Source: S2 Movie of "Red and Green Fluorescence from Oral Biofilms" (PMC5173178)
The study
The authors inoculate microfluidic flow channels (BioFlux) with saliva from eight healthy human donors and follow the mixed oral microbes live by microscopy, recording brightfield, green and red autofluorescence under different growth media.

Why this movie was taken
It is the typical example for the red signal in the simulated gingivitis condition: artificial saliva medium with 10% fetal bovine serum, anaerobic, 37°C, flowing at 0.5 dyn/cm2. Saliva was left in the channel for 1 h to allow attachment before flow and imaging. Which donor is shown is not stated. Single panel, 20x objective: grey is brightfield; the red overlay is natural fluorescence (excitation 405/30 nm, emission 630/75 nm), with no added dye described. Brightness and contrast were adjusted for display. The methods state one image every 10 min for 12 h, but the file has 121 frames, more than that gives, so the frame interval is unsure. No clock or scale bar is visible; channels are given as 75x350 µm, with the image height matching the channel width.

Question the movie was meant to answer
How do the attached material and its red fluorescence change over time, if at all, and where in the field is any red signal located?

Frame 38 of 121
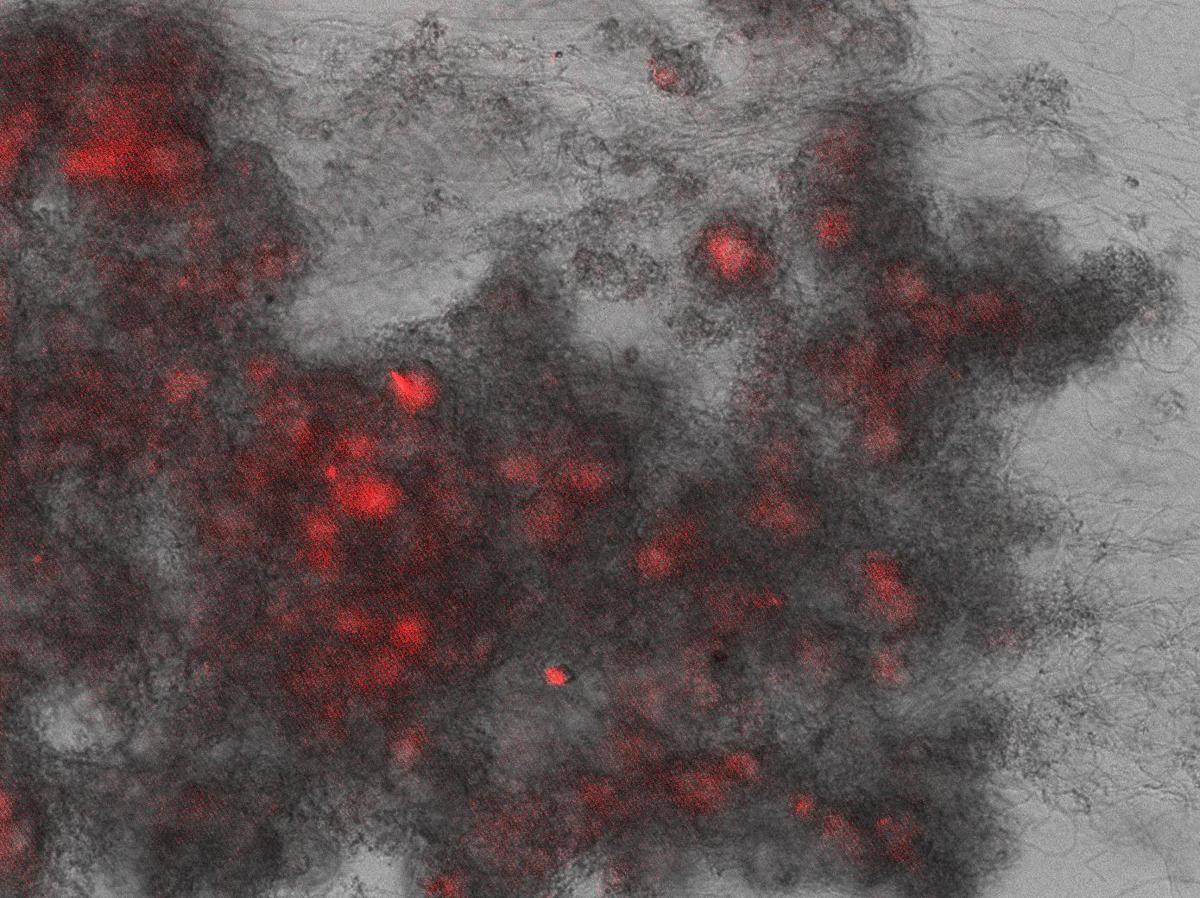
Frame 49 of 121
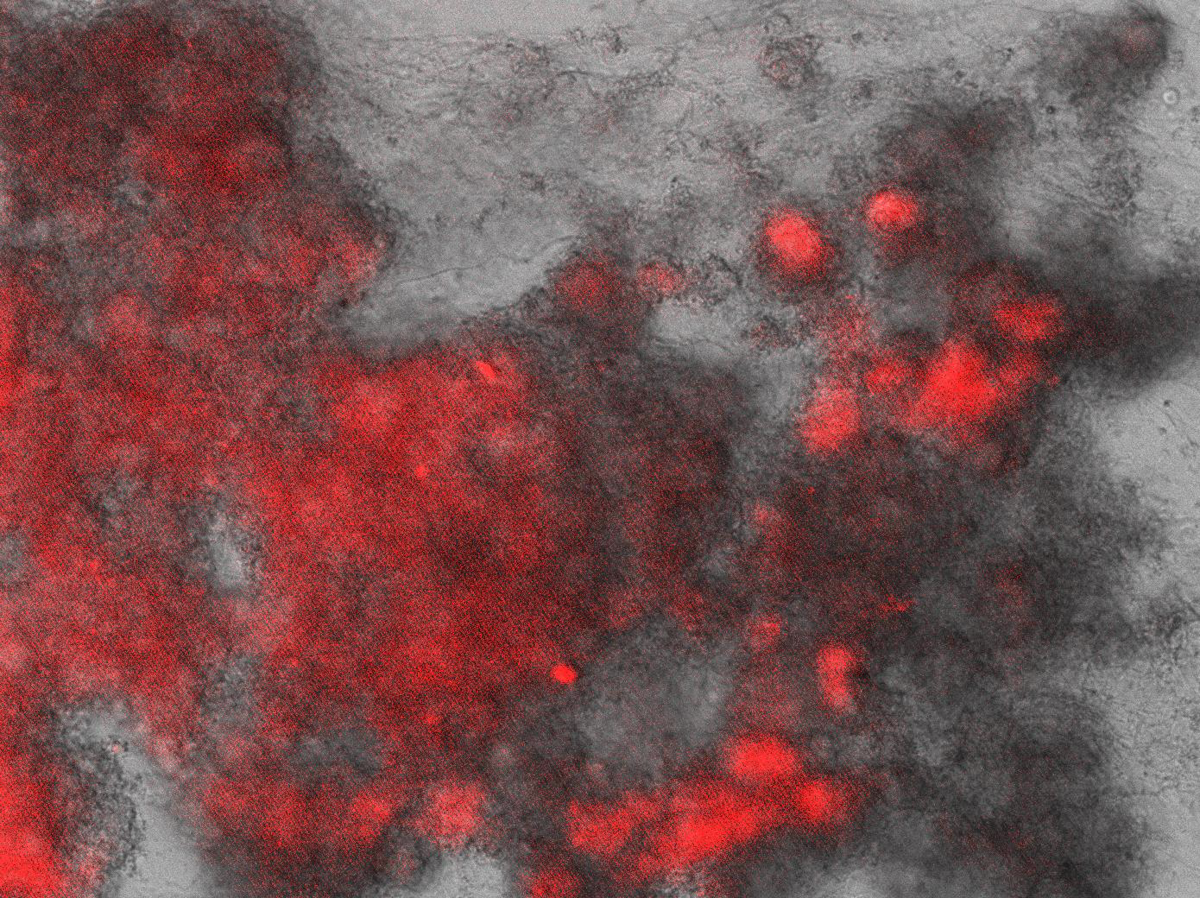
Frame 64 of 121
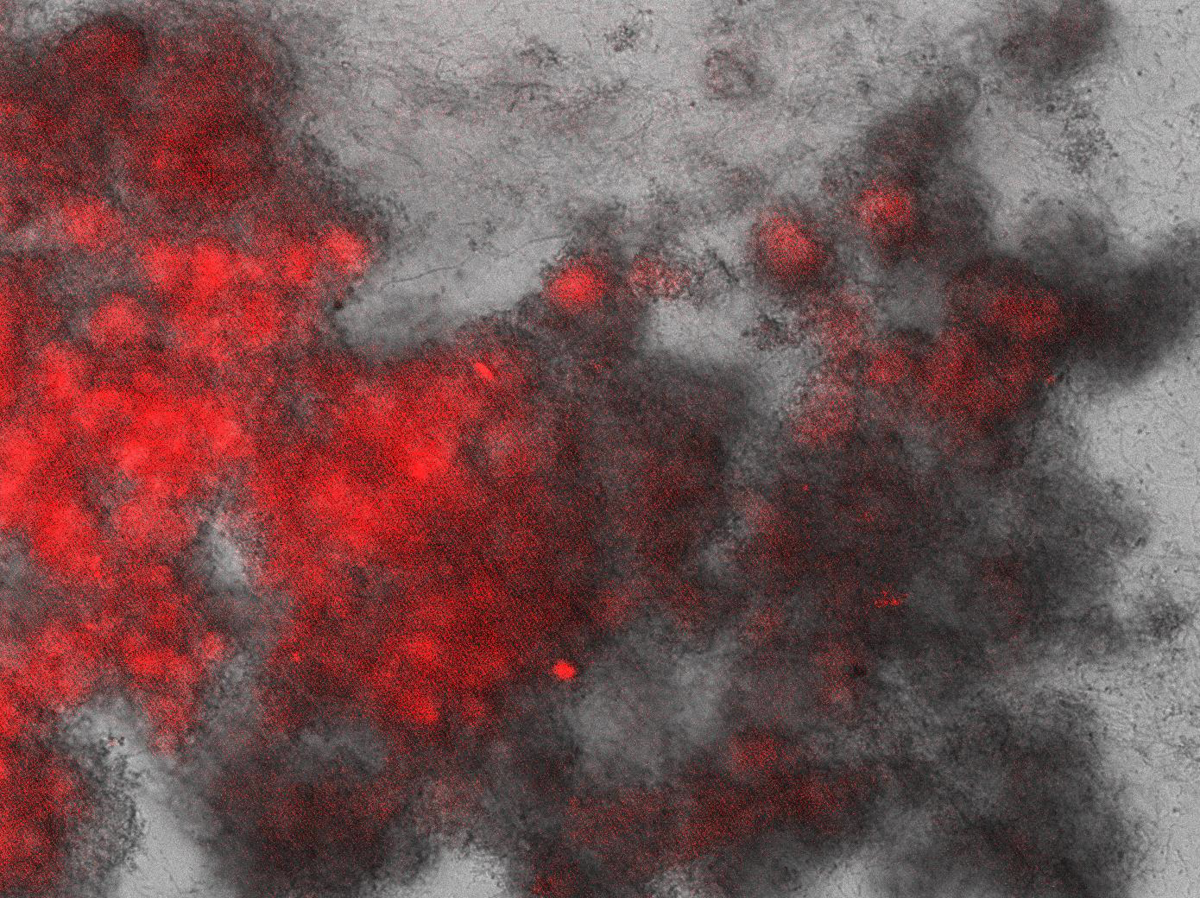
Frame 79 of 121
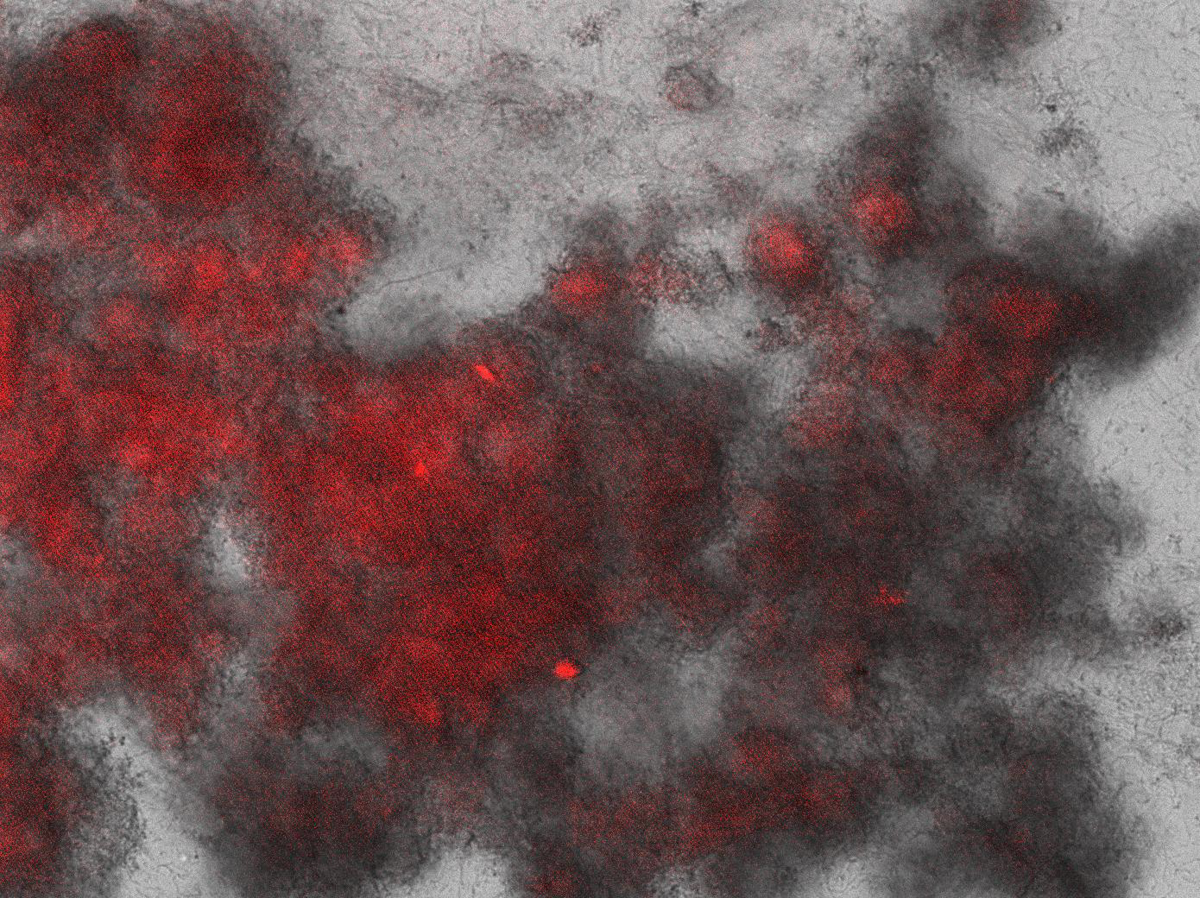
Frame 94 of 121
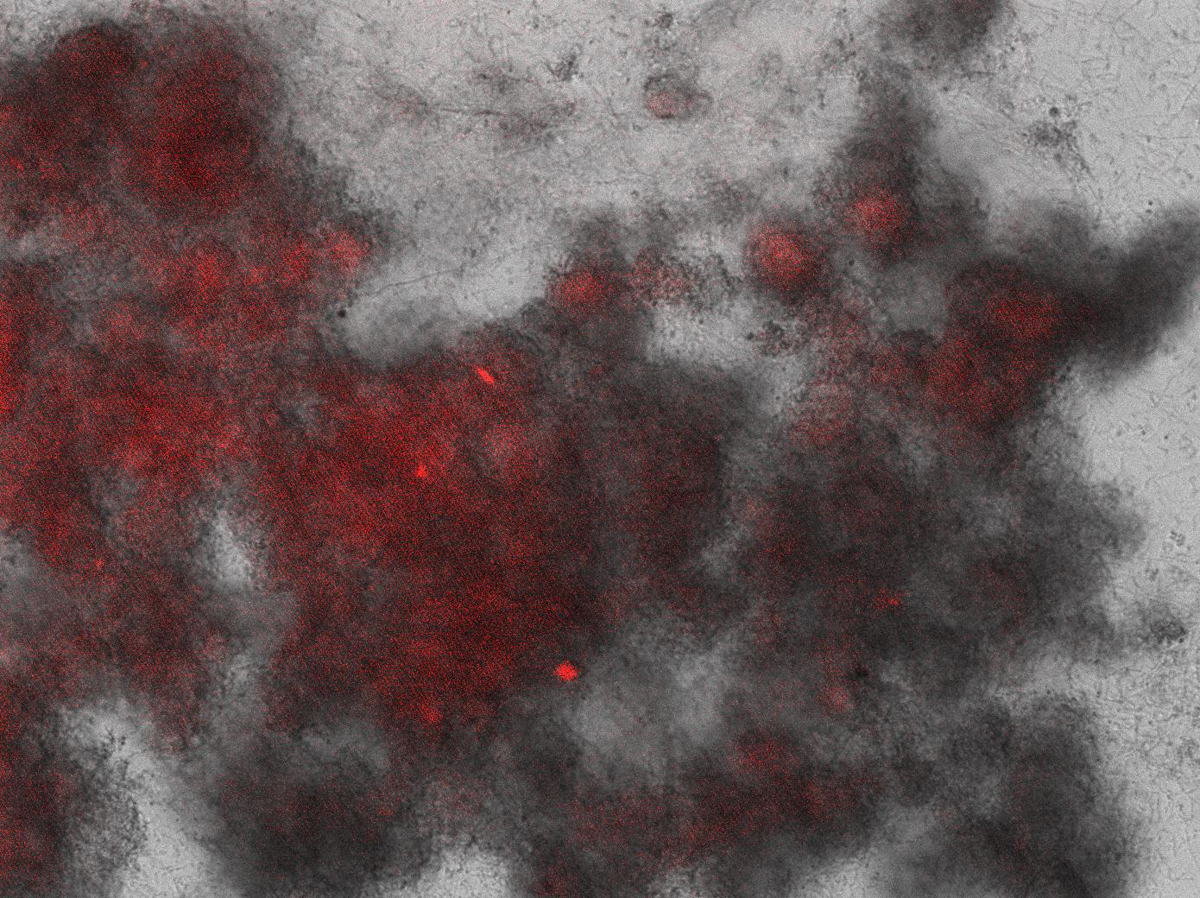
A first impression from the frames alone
Import of new biomass stops once the mat jams, suggesting the channel has become partly or fully plugged. Seen: between frames 21 and 38, new masses lodge or are torn away within single intervals. After the slide at frame 38 and a short further shift, the sampled frames show no new mass arriving and no piece of the core mat leaving for about 80 frames. Loose aggregates beside the mat creep upstream instead of being carried downstream. Inference: the mat, or a blockage outside the field, may have cut local flow sharply. This would also fit the absent turnover and the upstream drift, and it would change how the red flare is read: it could follow loss of flow rather than serum medium at the stated shear. Established: a pressure-driven channel can lose flow when biomass raises its resistance. An alternative is that upstream biomass was exhausted, or that flow continues around the mat but carries little.

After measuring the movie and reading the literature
Biofilm traffic halts as flow stutters, probably clogging
In all three independent example channels, big clumps of mouth bacteria abruptly stop arriving and leaving partway through the recording; in one of them, loose clumps first flick downstream three times and then creep upstream, as expected if the flow stutters and fades, although flow itself was never measured.

Flow speed was not measured in any movie, and the one substitute I tried failed its control: specks passing at frames 2-15, under nominal flow, were hardly streaked. What follows is indirect.

The halt is real. In this serum field 11 frames between 23 and 39 show large changes, and none of the 82 later frames does. The mat core stays put and camera noise still varies, which excludes stage drift and repeated frames. Large turnover also ends in both other independent fields, at frame 51 in anaerobic sucrose and 65 in aerobic sucrose: 3 of 3. In anaerobic sucrose the mass had already left and the open field simply stopped changing, so a mat jammed in view is not required.

A quiet image does not by itself mean lost flow, because early frames under nominal flow are quiet too. Evidence for changed flow exists in 1 of 3 fields. In serum, loose material beside the fixed core jumps downstream at frames 49, 51 and 53 (32 of 37, 54 of 59 and 56 of 70 matched patches, against 0 of 84 in the core) and springs back at least partly. The patches overlap, so this is one band moving together. Afterwards two tracked aggregates creep 125 and 155 px upstream, with a time constant near 25 frames. I infer surges through a partly plugged channel, then declining drag. This corrects the first reader: flow was not cut off cleanly at frame 38; the clearest change comes after frame 54.

Several results go against a general clogging account. Neither sucrose field creeps or, in the frames tested, pulses. Anaerobic sucrose keeps its flow-aligned texture. The creep is far slower than the springs back, so growth or slow back-flow may contribute. Pressure fluctuations could also make the pulses. I give stuttering clogging about 60% for the serum field and make no claim for the others, where exhausted supply of loose biomass fits as well.

Fig 5 shows this same field at 6 and 12 h, placing 12 h near frame 70-73. The interval is therefore about 10 min, the halt falls near 6.5 h, and the last 8 h lie past the published endpoint. The paper states that the channels are vulnerable to clogging and for that reason stopped at 12 h. It reports neither the halt in its examples nor the pulses and creep; all its figures were viewed, but S1 Table was not available.

Core red peaks at frame 55 as the pulses end and then falls, while green does not. In one contrast-adjusted field this is a coincidence worth testing with beads and outlet volume, not a cause.

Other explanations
1) Flow continues, but loose upstream biomass is used up or firmly attached: about 20% for serum, and at least as good as clogging for the two sucrose fields. For: biomass plateaus around 6-8 h in most S1 Fig panels; no creep and kept alignment in anaerobic sucrose. Against in serum: does not explain pulses or creep.
2) Slow creep is growth, contraction or slow back-flow between wells, with flow not necessarily lost: about 15%. For: tau of about 4 h. Against: growth does not give one-frame downstream jumps and returns.
3) Pump or supply cause (pressure fluctuation, medium exhausted): about 5%. It could make the pulses without any clog. My estimate from shear and channel size is roughly 0.08 mL/h, so 1.5 mL would last about 18 h; no step is seen in patch motion at frames 72-77 around the programmed 12 h end. Pressure logs are not available.
4) Artefact (stage drift, duplicated or spliced frames): rejected; 0 core patches move while the loose band jumps, and noise differs between frames.

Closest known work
Nearest, opened: PMC5173178, the source. Same: clogging named as a limit, floating clumps named. What is left as new: times of the halt in its three example fields, and pulses plus upstream creep in one.
Opened, passages only: PMC13520613, same BioFlux 1000Z and camera model, S. mutans alone or with saliva. Same: clusters classed as stationary, washed away, or washed away and replaced over 10 h. Differs: the passages returned report no halt of turnover or upstream creep.
Not opened, abstracts only: PMC9803713 (rigid particles clog tapered microchannels); PMC8352988 (model of viscoelastic biofilm in shear, relaxation time 18 min, much shorter than the creep here); PMC4538384 (flocs sheared into streamers). Searches cover titles and abstracts only, so absence there is weak evidence.

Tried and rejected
Stage drift, splicing and repeated frames: rejected. Streak direction of single-frame specks as a flow meter: failed its control at frames 2-15, supporting only. Early block-displacement maps in the pale region were noisy. The incremental track of the right aggregate failed at frame 48 (score -0.04); the fixed-template track has scores of only 0.58-0.68 before frame 49, so its +49 px jump is less sure than the grid count. Creep in sucrose fields: tested, absent, within about 3 px. Mat in view as general cause of the halt: rejected by anaerobic sucrose. Texture anisotropy as a universal sign of flow: rejected, since aerobic sucrose is near 0 throughout. Speck alignment at frames 96-120 is slightly negative (-0.080 +- 0.023), unexplained.

